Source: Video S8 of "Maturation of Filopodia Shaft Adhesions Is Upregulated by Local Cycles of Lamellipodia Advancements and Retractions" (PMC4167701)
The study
The authors film rat embryonic fibroblasts (REF52 line) as they attach to and spread on surfaces coated with fibronectin. They study the adhesions that form along filopodia (thin finger-like protrusions) and how these relate to movements of the lamellipodium (the flat, sheet-like cell edge).

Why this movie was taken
It follows one untreated cell on fibronectin-coated glass soon after plating, starting about 5 min after seeding, to compare two sites at the same cell edge. The cell stably expresses β3-integrin-EGFP (green), which marks integrin clusters at adhesions to the substrate; the membrane is stained with the lipid dye DiI (red). It is a single-panel overlay from a confocal microscope at 37°C, one image every 12 s. The printed clock runs from 0 to 264 s; scale bar 5 µm. The vertical and horizontal white arrows each mark the position of one filopodia adhesion.

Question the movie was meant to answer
How does the cell edge move at each of the two marked adhesions, and what happens to each adhesion over time?

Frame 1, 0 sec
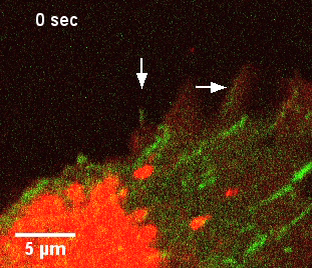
The cell is a fibroblast in early spreading, gripping fibronectin through integrins while actin polymerization pushes its edge outward. β3-integrin, as αvβ3, binds fibronectin outside the cell and couples through talin and other adaptors to actin inside. From other work, filopodia are stiffened by bundled actin and can form adhesions along their shafts, while branched actin drives the lamellipodium forward between them. Those shaft adhesions could anchor the advancing sheet, guide it, or be pulled rearward and lost, and comparing two of them on one edge tests how their fate relates to edge movement.

At the start, the thick, DiI-rich cell body gives way to a thin lamella already carrying elongated β3-integrin clusters. Most run obliquely outward, as expected for adhesions aligned with actin bundles under tension. The leading edge is uneven, with faint membrane projections separated by recesses. Below the vertical arrow, a short, weak integrin streak extends just beyond the visible sheet, so its filopodium is mostly uncovered. At the horizontal arrow, a longer, faint streak lies along a pointed projection with membrane spread beside it, so the sheet has probably already advanced along this filopodium. The compact DiI-bright bodies in the lamella are probably internalized membrane vesicles. A single frame cannot show whether either site is advancing or retracting.

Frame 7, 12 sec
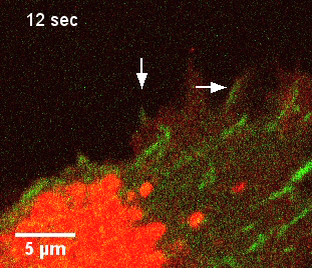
The cell edge is already behaving differently from place to place, while most integrin clusters hold their positions. Between the vertical-arrow filopodium and the next projection, the lamellipodium has filled part of the recess with thin DiI-stained membrane, probably driven by branched actin assembly. The neighbouring projection now continues as a faint process toward a membrane dot that was already present, so that dot was probably its filopodial tip.

The vertical-arrow β3-integrin streak stays in place with its outer end still bare. At the horizontal arrow, the adhesion also stays put and stands out more clearly, but the membrane beside it has thinned or drawn back. The sheet can therefore fluctuate without immediately dislodging this adhesion, although one interval in such a dim signal is weak evidence for retraction.

Deeper in the lamella, the larger adhesions persist, whereas a faint streak between them has weakened. If it is the same body, one DiI-rich vesicle has moved about 1.5 µm toward the cell body, fast enough to suggest motor-driven transport.

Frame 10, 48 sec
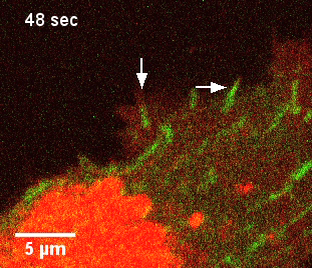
The lamellipodium now closes around both marked filopodia, and both adhesions strengthen as it does. At the vertical arrow, DiI-stained membrane advances by about 1 µm by 24 s, engulfing the formerly bare β3-integrin streak, and a thinner veil reaches almost another micrometre ahead by 48 s. The streak's outer end stays put while its signal nearly doubles, so the sheet is probably moving over a filopodium already anchored to fibronectin.

At the horizontal arrow, the projecting membrane tip pulls back slightly until 24 s while the sheet fills the recess beside it by about 2 µm. The edge then straightens and pauses at the adhesion's outer end from about 24 to 48 s, and the integrin signal rises steadily there. More integrin is probably clustering as actin retrograde flow loads the anchor. The projection between the arrows withdraws after 24 s as a short integrin streak emerges along its base.

Farther along, the sheet surges outward by 2 µm or more. Older lamellar adhesions dim slightly, from bleaching or early turnover. A DiI-rich vesicle moves toward the cell body and back, so earlier inward movement need not mean sustained transport.

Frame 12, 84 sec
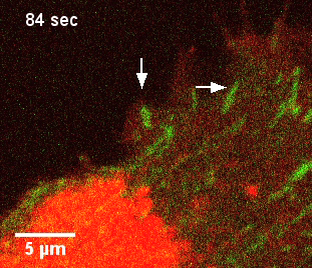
The advance has switched sites. At the horizontal arrow, where the edge had paused, the lamellipodium sweeps past the adhesion. DiI-stained membrane spreads in from the neighbouring surge, and by 84 s its edge lies about 4 µm beyond the integrin streak, with fine filopodia ahead of it. The adhesion stays in place, so the sheet probably advances over an existing anchor by branched actin assembly. Yet its integrin signal has already dropped by about a quarter from 48 s, so it stops growing as the edge leaves it. A small integrin streak appears behind this new edge.

At the vertical arrow the thin veil ahead of the adhesion withdraws and the sheet stops at its outer end, where the β3-integrin cluster becomes slightly brighter and clearly broader. Bleaching alone would not dim one adhesion while sparing the other. The cluster is probably still recruiting integrin under load, so edge advance and adhesion growth need not coincide.

Between the arrows, a membrane projection reaches about 3.5 µm outward between 72 and 84 s and comes to lie just beside the earlier dot. Deeper in, an older long adhesion dims along its inner half, through turnover or bleaching. One DiI-rich vesicle fades, perhaps because it left the focal plane.

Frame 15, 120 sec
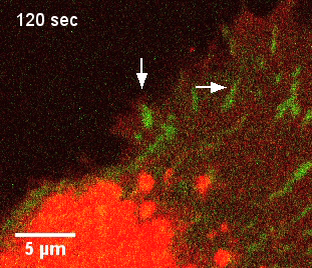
The fibroblast is now building a second row of adhesions ahead of the horizontal-arrow site, so spreading there is moving on to new anchors. The sheet keeps advancing, and from 96 s further β3-integrin streaks appear and persist near its front, about 3-4 µm beyond the marked adhesion. They lie roughly where filopodia projected at 72-84 s, suggesting that filopodial attachments are again being overtaken by lamellipodium. The marked adhesion stays put but keeps weakening, and by 120 s its signal is about a third below its 48 s level. Bleaching contributes, but the vertical-arrow cluster gains signal meanwhile, so the overtaken adhesion is probably losing integrin locally. The older adhesion behind it has faded steadily almost to nothing, consistent with turnover.

At the vertical arrow, the adhesion remains strong and its outer end stays fixed while the edge ahead barely moves. The sheet instead spreads sideways by about 1 µm, and a small integrin cluster strengthens behind it.

Between the arrows, membrane fans out as far as the dot by 108 s, then partly withdraws by 120 s, leaving the dot isolated, while the neighbouring notch fills. DiI-rich bodies rearrange too quickly to track individually, probably through motor-driven transport.

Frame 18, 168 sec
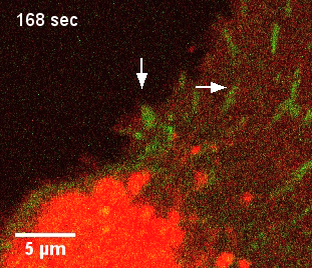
The fibroblast is shifting its β3-integrin anchorage forward where the lamellipodium advanced, while spreading stays stalled at the vertical arrow. Past the horizontal arrow, the sheet fills an edge notch, and a streak near its front becomes sharper and stronger, so this newer filopodial attachment is probably maturing under load. The marked adhesion, now well inside the sheet, stays put but is fainter by 168 s. Other adhesions dim too, so bleaching or focus contributes, yet the front streak is brighter than at 120 s, which argues for some local turnover.

At the vertical arrow, the sideways sheet has withdrawn into a thin spike by 144-156 s, and little membrane remains ahead of the adhesion. The cluster's outer end holds its position while it widens into a blunt wedge, probably by adding integrin along its side. It dims at 168 s, but so do adhesions elsewhere, so this step does not show integrin leaving the cluster. Behind it, an elongated adhesion breaks into patches, suggesting disassembly.

Between the arrows, a new integrin streak appears at a projection's base near the edge as the one behind it weakens.

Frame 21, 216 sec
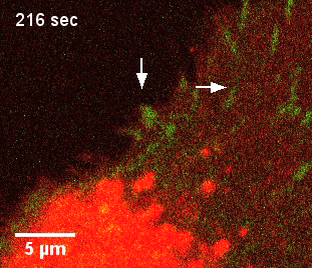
The fibroblast keeps spreading past the horizontal arrow while the edge at the vertical arrow stays stalled, so the two sites are still diverging. Beyond the horizontal arrow, the lamellipodium fills more of the edge recess and by 216 s comes close to the isolated membrane dot, about 1 µm further on. The marked β3-integrin adhesion, now well behind the edge, becomes shorter and fainter without sliding inward. The first front streak holds its signal, and another streak still nearer the advancing edge lengthens and strengthens. General bleaching therefore cannot explain everything; the cell is probably dismantling older anchors while loading newer ones. Deeper in the lamella, a long adhesion loses its inner end, consistent with the same turnover.

Between the arrows, the integrin streak at the margin now sits at the root of a thin filopodium that extends about 3 µm at 180-192 s and is hardly visible by 216 s. This anchor can therefore support brief filopodial growth without the sheet following.

At the vertical arrow, the cluster remains a broad wedge right at the cell margin, with almost no membrane ahead, and the side spike shortens slightly. Its signal holds nearly constant from 168 s, so it probably still resists inward pull, but holding the edge has not restarted protrusion.

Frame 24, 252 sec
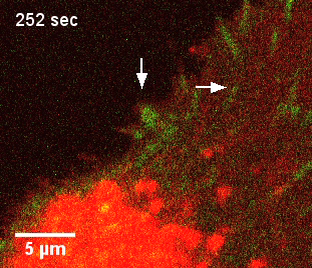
The lamellipodium beyond the horizontal arrow has switched from advance to partial withdrawal, with newer integrin anchors holding their places. The sheet draws back by roughly 1 µm around the front β3-integrin streak, and from 240 s the edge notch reopens. The streak's inner end stays fixed and its outer end now lies close to the dim margin, so the retreat probably stops near this anchor while retrograde flow or contraction pulls the sheet back. It looks slightly longer at 252 s, but no more than in earlier fluctuations, so growth along a filopodium is not established. A membrane strand reaches the isolated dot by 252 s, suggesting that part of an old filopodium remains or has been re-covered.

The marked adhesion is now only a faint, thin trace well inside the sheet. It fades in place even though the edge nearby is retreating, which supports disassembly.

At the vertical arrow, the wedge-shaped cluster stays strong at the cell margin, with only a sliver of membrane ahead and the side spike still present. This adhesion therefore outlasts its counterpart without supporting sustained advance.

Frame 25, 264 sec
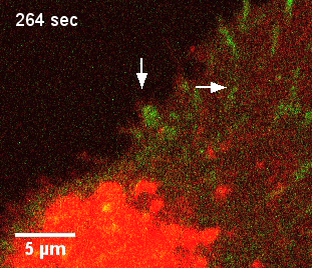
The two sites end the movie in opposite states. At the vertical arrow, the stalled edge still rests on a strong β3-integrin cluster, which remains a broad wedge with no clear inward slide, while the side spike grows fainter. At the horizontal arrow, the sheet remains about 5 µm past the marked adhesion, which persists only as a faint trace in its original place. The front streak is about as long as it was at 216 s, so the edge withdrawal has not removed this anchor. Between the arrows, a thin filopodium again projects from the marginal integrin streak.

Over the whole movie, the lamellipodium covered both adhesions, but sustained advance followed only at the horizontal arrow. The edge paused there for well under a minute before leaving, whereas at the vertical arrow it stayed at the adhesion's outer end. Probably the overtaken adhesion lost load and disassembled as newer anchors took over, while the marginal one stayed loaded by retrograde flow and contraction. Force was not measured, and two sites cannot show whether adhesion fate causes edge behaviour or follows it.

One DiI-rich vesicle now abuts the cell body, probably after inward transport.

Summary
A spreading fibroblast extends filopodia that grip fibronectin through β3-integrin, and its lamellipodium, probably driven by branched actin, advances between and over these anchors. By 24-48 s the sheet had closed around both marked adhesions and paused near their outer ends, and integrin signal rose at both. Between 48 and 84 s the sheet swept past the horizontal-arrow adhesion, which at once began to lose signal. From 72-96 s new integrin streaks appeared ahead, and one strengthened while the marked adhesion faded in place to a trace by 264 s, so the cell was probably transferring anchorage forward. Part of this front withdrew around 240-252 s.

At the vertical arrow the edge stayed at the adhesion's outer end, and the adhesion broadened and remained strong to the end. Older lamellar adhesions also faded, through turnover and bleaching. Retrograde flow and contraction could explain the contrast, but neither was measured. In other spreading cells, new adhesions locally slow retrograde flow, and the lamellipodium then protrudes from that new base (PMC2535565).

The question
The movie clearly shows the motion and fate of both adhesions. At the vertical arrow, the sheet advances 1-2 µm over the adhesion (0-48 s), its thin front withdraws, and it then stalls; the adhesion strengthens by 120 s, broadens, and persists at the margin (216, 264 s). At the horizontal arrow, the projecting tip pulls back while the sheet fills in beside it and pauses as the adhesion brightens (24-48 s). The edge then runs about 4 µm beyond by 84 s; the adhesion stays put and dims by about a quarter by 84 s and a third by 120 s, then further (216, 264 s).

The movie only partly explains the relationship. Brief contact with the edge goes with disassembly, and lasting contact goes with growth and persistence. The study's Video S7 is described as showing the same link for brief contact. Two sites without force or actin measurements cannot establish cause, and the horizontal adhesion's total loss resembles that of older lamellar adhesions, so it may simply reflect lying well inside the sheet.

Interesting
1. The vertical-arrow cluster widens on one side: its centre shifts roughly 0.7 µm along the edge (0-264 s), while its outer end and far side stay almost fixed. The isolated membrane dot holds its place, so stage drift is unlikely. One-sided addition of integrin fits better than sliding, but is not proven. Photobleaching half the cluster, with traction-force imaging, could separate these.

2. New β3-integrin streaks form in successive positions a few micrometres apart near the front (72-264 s). Filopodial attachments may set the steps of spreading. Confidence is moderate; test by inhibiting formins or fascin and measuring adhesion spacing and edge advance. Fibroblasts lacking Rac still spread by filopodia followed by veils between them (PMC3817791), so branched actin is not the only possible driver.

3. The membrane dot stays fixed to within about 0.15 µm for 264 s while links to it form and withdraw, and at 84 s a projection passes beside it. It could be an anchored filopodial tip or membrane left on the substrate. I cannot decide between them; labelling myosin-X and actin, or correlative electron microscopy, would help.

